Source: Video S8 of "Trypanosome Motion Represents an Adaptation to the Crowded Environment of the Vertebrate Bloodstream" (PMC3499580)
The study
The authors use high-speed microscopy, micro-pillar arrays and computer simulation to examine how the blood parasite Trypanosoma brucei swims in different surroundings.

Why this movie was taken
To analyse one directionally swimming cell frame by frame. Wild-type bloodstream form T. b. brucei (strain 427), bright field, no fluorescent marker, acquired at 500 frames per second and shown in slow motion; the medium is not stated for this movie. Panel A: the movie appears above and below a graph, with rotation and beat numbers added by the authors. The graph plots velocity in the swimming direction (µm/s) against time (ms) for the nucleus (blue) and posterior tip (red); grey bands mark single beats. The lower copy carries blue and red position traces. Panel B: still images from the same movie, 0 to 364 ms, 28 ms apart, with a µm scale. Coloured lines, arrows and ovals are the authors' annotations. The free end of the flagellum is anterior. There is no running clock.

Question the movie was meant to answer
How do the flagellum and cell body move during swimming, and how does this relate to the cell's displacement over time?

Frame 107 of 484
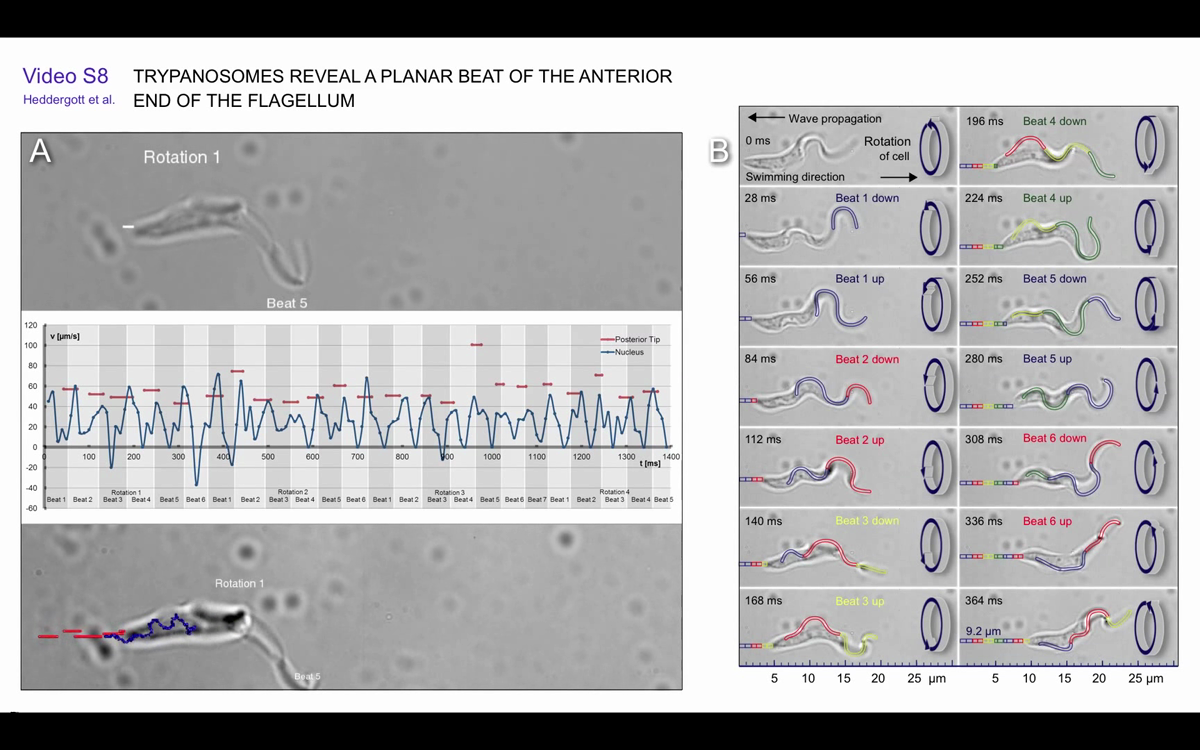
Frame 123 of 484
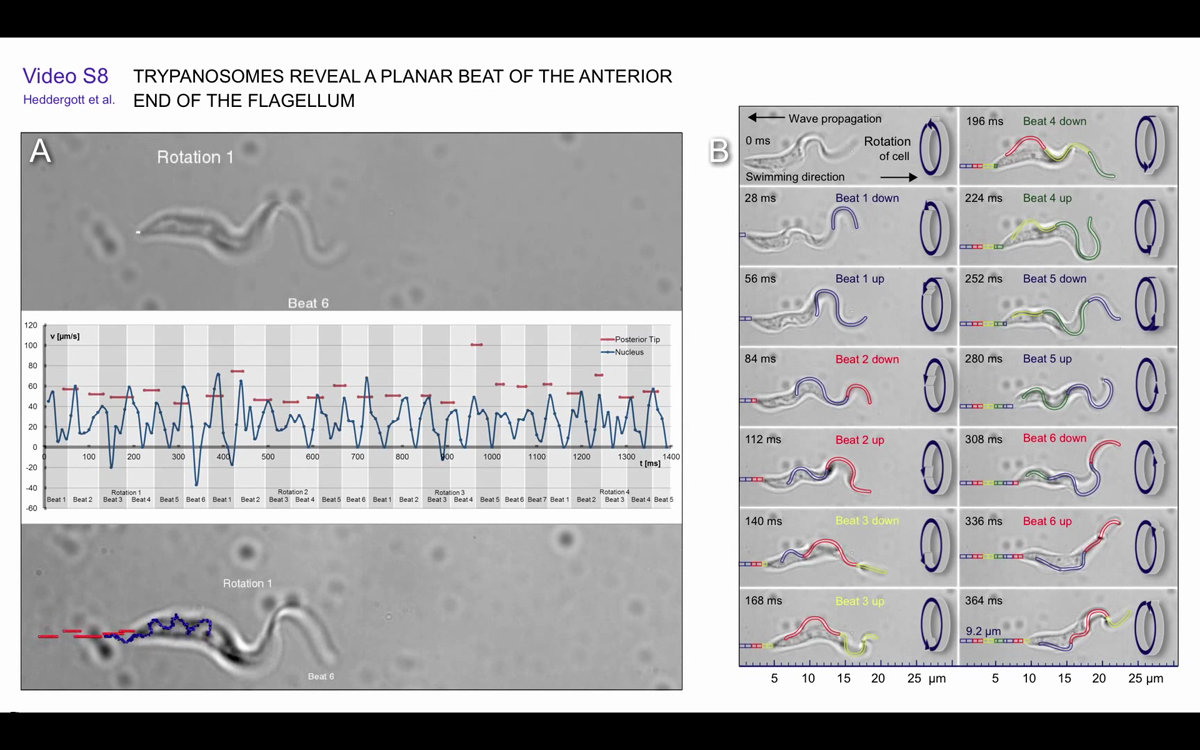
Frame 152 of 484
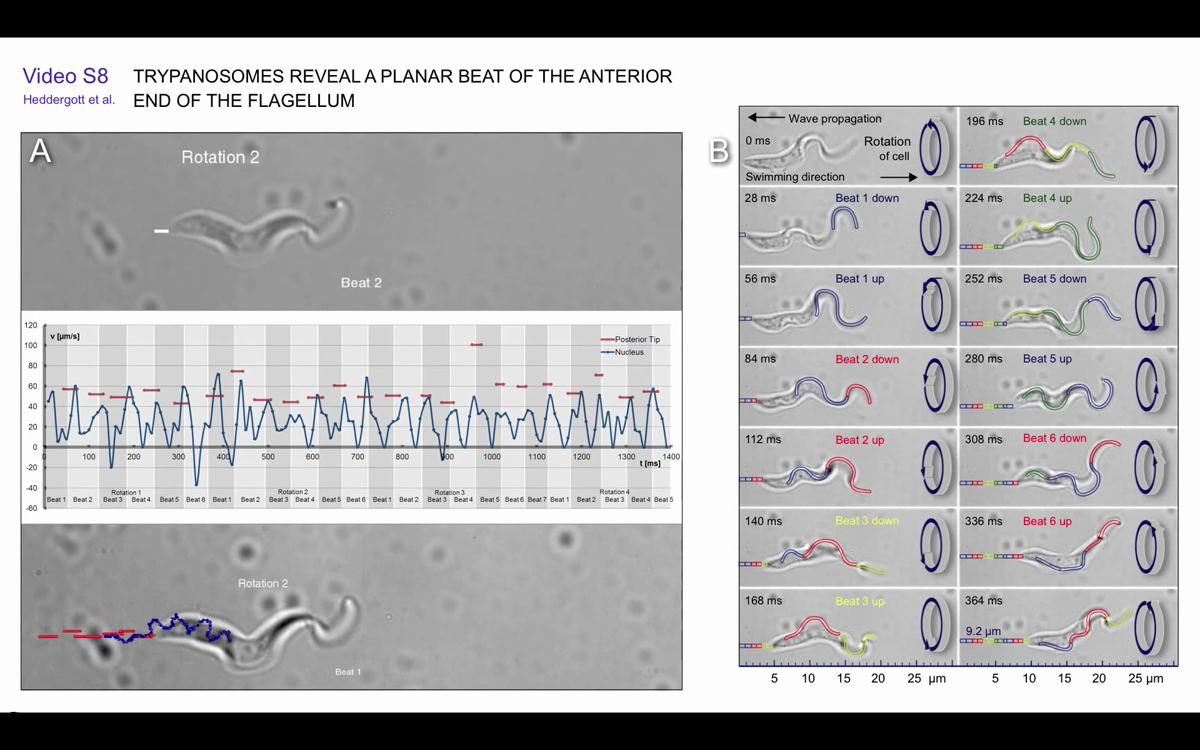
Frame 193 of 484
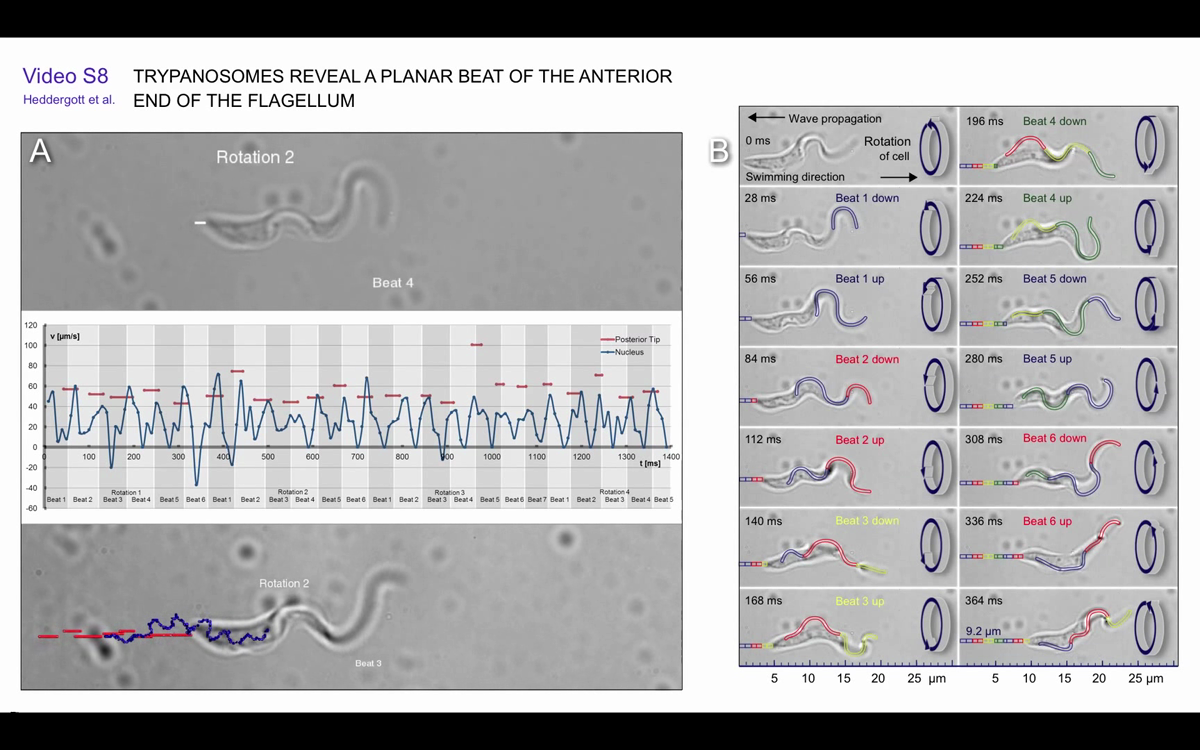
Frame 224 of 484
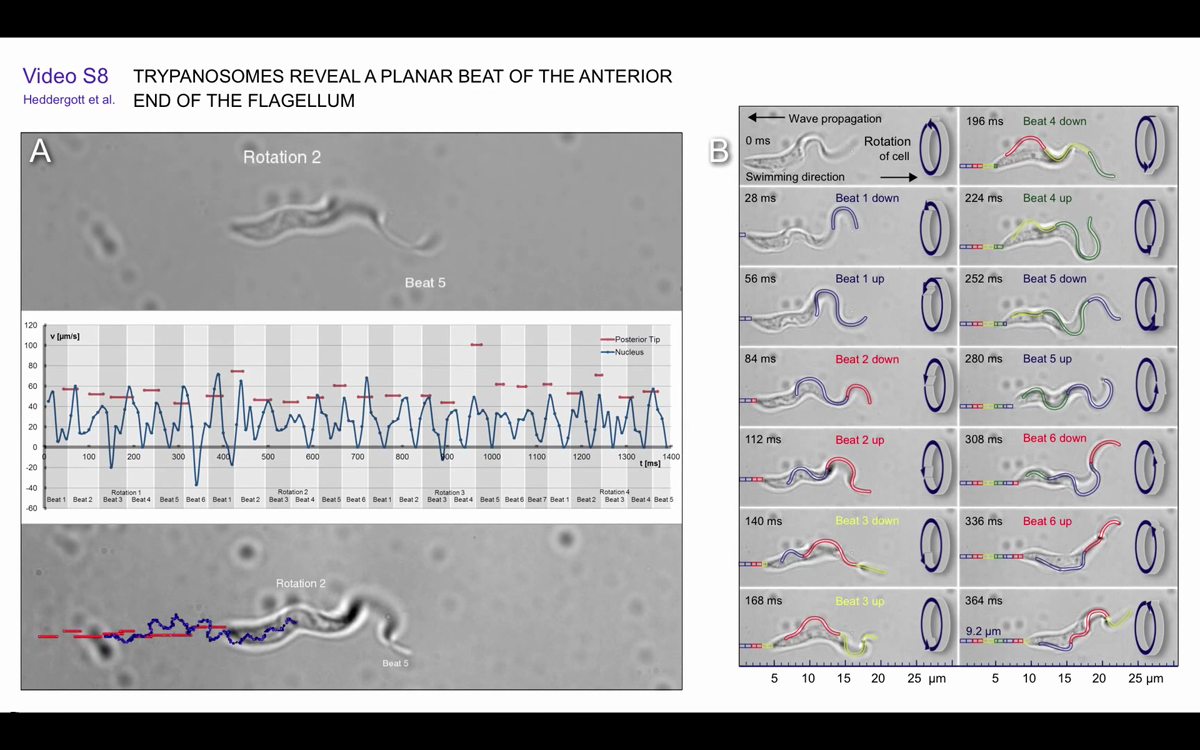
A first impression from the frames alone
The tip seems to leave the image plane before the rest of the flagellum, and to return first, as if the beat plane were twisted along its length. Frames: near the beat 1 to beat 2 transition (frames 152, 277, 415-428) the flagellum near the body still shows an in-plane S, while the tip already forms a compact or dense hook. The straight view follows (frames 166, 304, 442). Then the tip hook opens in-plane while the flagellum behind it is still straight (frames 42, 180, 456). The notes found that straight-to-U changes are too fast for a rigid quarter turn at 6-7 beats per turn. Inference: if the beat plane is twisted along the flagellum, the edge-on zone would sweep from tip to body with the wave. This would explain the fast change and would mean the beat is only locally planar. Alternatively, each bend may start in a plane set by the tip's current orientation and be carried rearward while the cell turns.

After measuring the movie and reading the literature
Trypanosome flagellum tip turns edge-on first
In one swimming parasite, in all four of its turns seen side-on in this way, the flagellum tip turned edge-on to the camera before the parts behind it, which may mean that its nearly flat beat is slightly twisted along its length, though this was not measured in three dimensions.

What could not be tested comes first: the flagellum was not traced in three dimensions, the tracer was not checked on synthetic images, and the phase test was made in one cell only.

A bloodstream trypanosome swims flagellum first. Bends run from the free tip back over the body while the whole cell spins. The authors describe the free end as beating in one flat, rotating plane. The first reader noticed that the tip seems to go edge-on before the rest and to come back first.

That order of events is real in this movie. In 4 of 4 beat 1 to beat 2 transitions the tip becomes a compact spot while the part behind still shows an S; the spot becomes a cusp travelling rearward; and a fresh hook opens at the tip while the part behind is still straight. Two of the three opposite half-turns were viewed closely and look similar but less clean. Strong tip spots occur in 7 of 7 half-turns and only in half of the phase bins, so they are not equally common at all phases, which was the reader's own refuting condition.

A twisted beat plane is the likelier reading, not a demonstrated one. A spinning flat beat gives two frequency lines, found at 13.95 and 19.18 Hz. Their phases drift apart as if the plane turned by 26 degrees (10-40) over about 10 um, tip leading, in 3 of 3 non-overlapping turns; ideal untwisted simulations stay within 3 degrees. This is about half of what bends keeping a fully fixed plane would give.

Several measurements go the other way. The displacement envelope is nearly simultaneous and partly in the wrong order. Spot phases along the cell are not monotonic and are late at the outermost positions. The most distal stretch, roughly the free flagellum, gives 10 degrees with a range including zero. Twist per length is similar in all stretches, so it cannot be assigned to the attached part. The claim that straight-to-U is too fast for rigid rotation is weak, because strongly bent hooks open quickly in projection. In Video S5 panel C, one other cell shows a similar spot moving bodywards, unmeasured.

The source figures opened (3, 4, 5) show such views and a plane turning from beat to beat, but no lag along the flagellum in the passages read. The nearest paper opened, PMC5308837, already fits beat-plane orientation along rotating insect-stage cells. What remains is a tip-first order and an uncertain lag in one bloodstream cell; cause and mechanism are untested.

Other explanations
1. One flat plane rotating with the cell, no twist (0.25). For: distal part compatible with zero; near-simultaneous envelope. The reader's argument that straight-to-U is too fast is weak: tan(seen)=tan(true) x sin(tilt from edge-on), so an 80 degree bend looks about 67 degrees after 24 degrees of turn, about 26 ms here (calculation, not a measurement). Against: phase difference over the traced length exceeds ideal untwisted simulations.
2. Bend planes fully frozen in space as bends run rearward (0.1). For: cusps persist for about 60 ms (1 followed). Against: fraction 0.5 (0.2-0.8). Not excluded: frozen simulations at amplitude 1.5 rad read 0.67. Fixed material twist and a bend-carried plane were not separated.
3. Tracing, focus or projected-length artefact giving the phase difference (0.1). For: hook errors seen in checks, tracer not tested on synthetic images. Against: the order of events is visible in raw frames at 4 of 4 transitions.
4. Bihelical or alternately reversing rotation (below 0.05): the source reports one-way rotation; two clean lines fit that but do not prove the sense.

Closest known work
Nearest: PMC5308837, opened (passages). Fits rotation phase and beat-plane orientation at 8 points along rotating T. brucei; trypomastigote strongly chiral; epimastigote-like beats look planar edge-on. Same: beat plane allowed to vary along a rotating cell. Differs: insect-stage cells, and it argues the flagellum has no intrinsic non-planar beat. Left as new: only the visible tip-first order and a lag estimate in one bloodstream cell.
PMC12136433, opened (passages): bloodstream model and observations; anterior two thirds nearly planar, posterior third complex because wrapped round the body.
PMC6737910, opened (passages): Leishmania bends stay in a plane that can change over a beat cycle, requiring twist at the base.
PMC4752354, opened: no match for planar, beat plane, twist, torsion or out of plane.
PMC8249298, not opened (abstract): non-planar sperm beat with twisted-ribbon path.

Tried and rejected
Fixed-x displacement envelope: near-simultaneous, partly in the wrong order; crude and poor at the tip, but counted against the reading. Spot phase by position: not monotonic, outermost positions late; counted against. First skeleton cut hook corners and was replaced; a check gave no output; a check ran out of memory. Earlier wording that the twist lies mostly in the attached part is withdrawn: twist per length is similar in all stretches. Other movies were not measured because of small, clipped or unsteady cells.

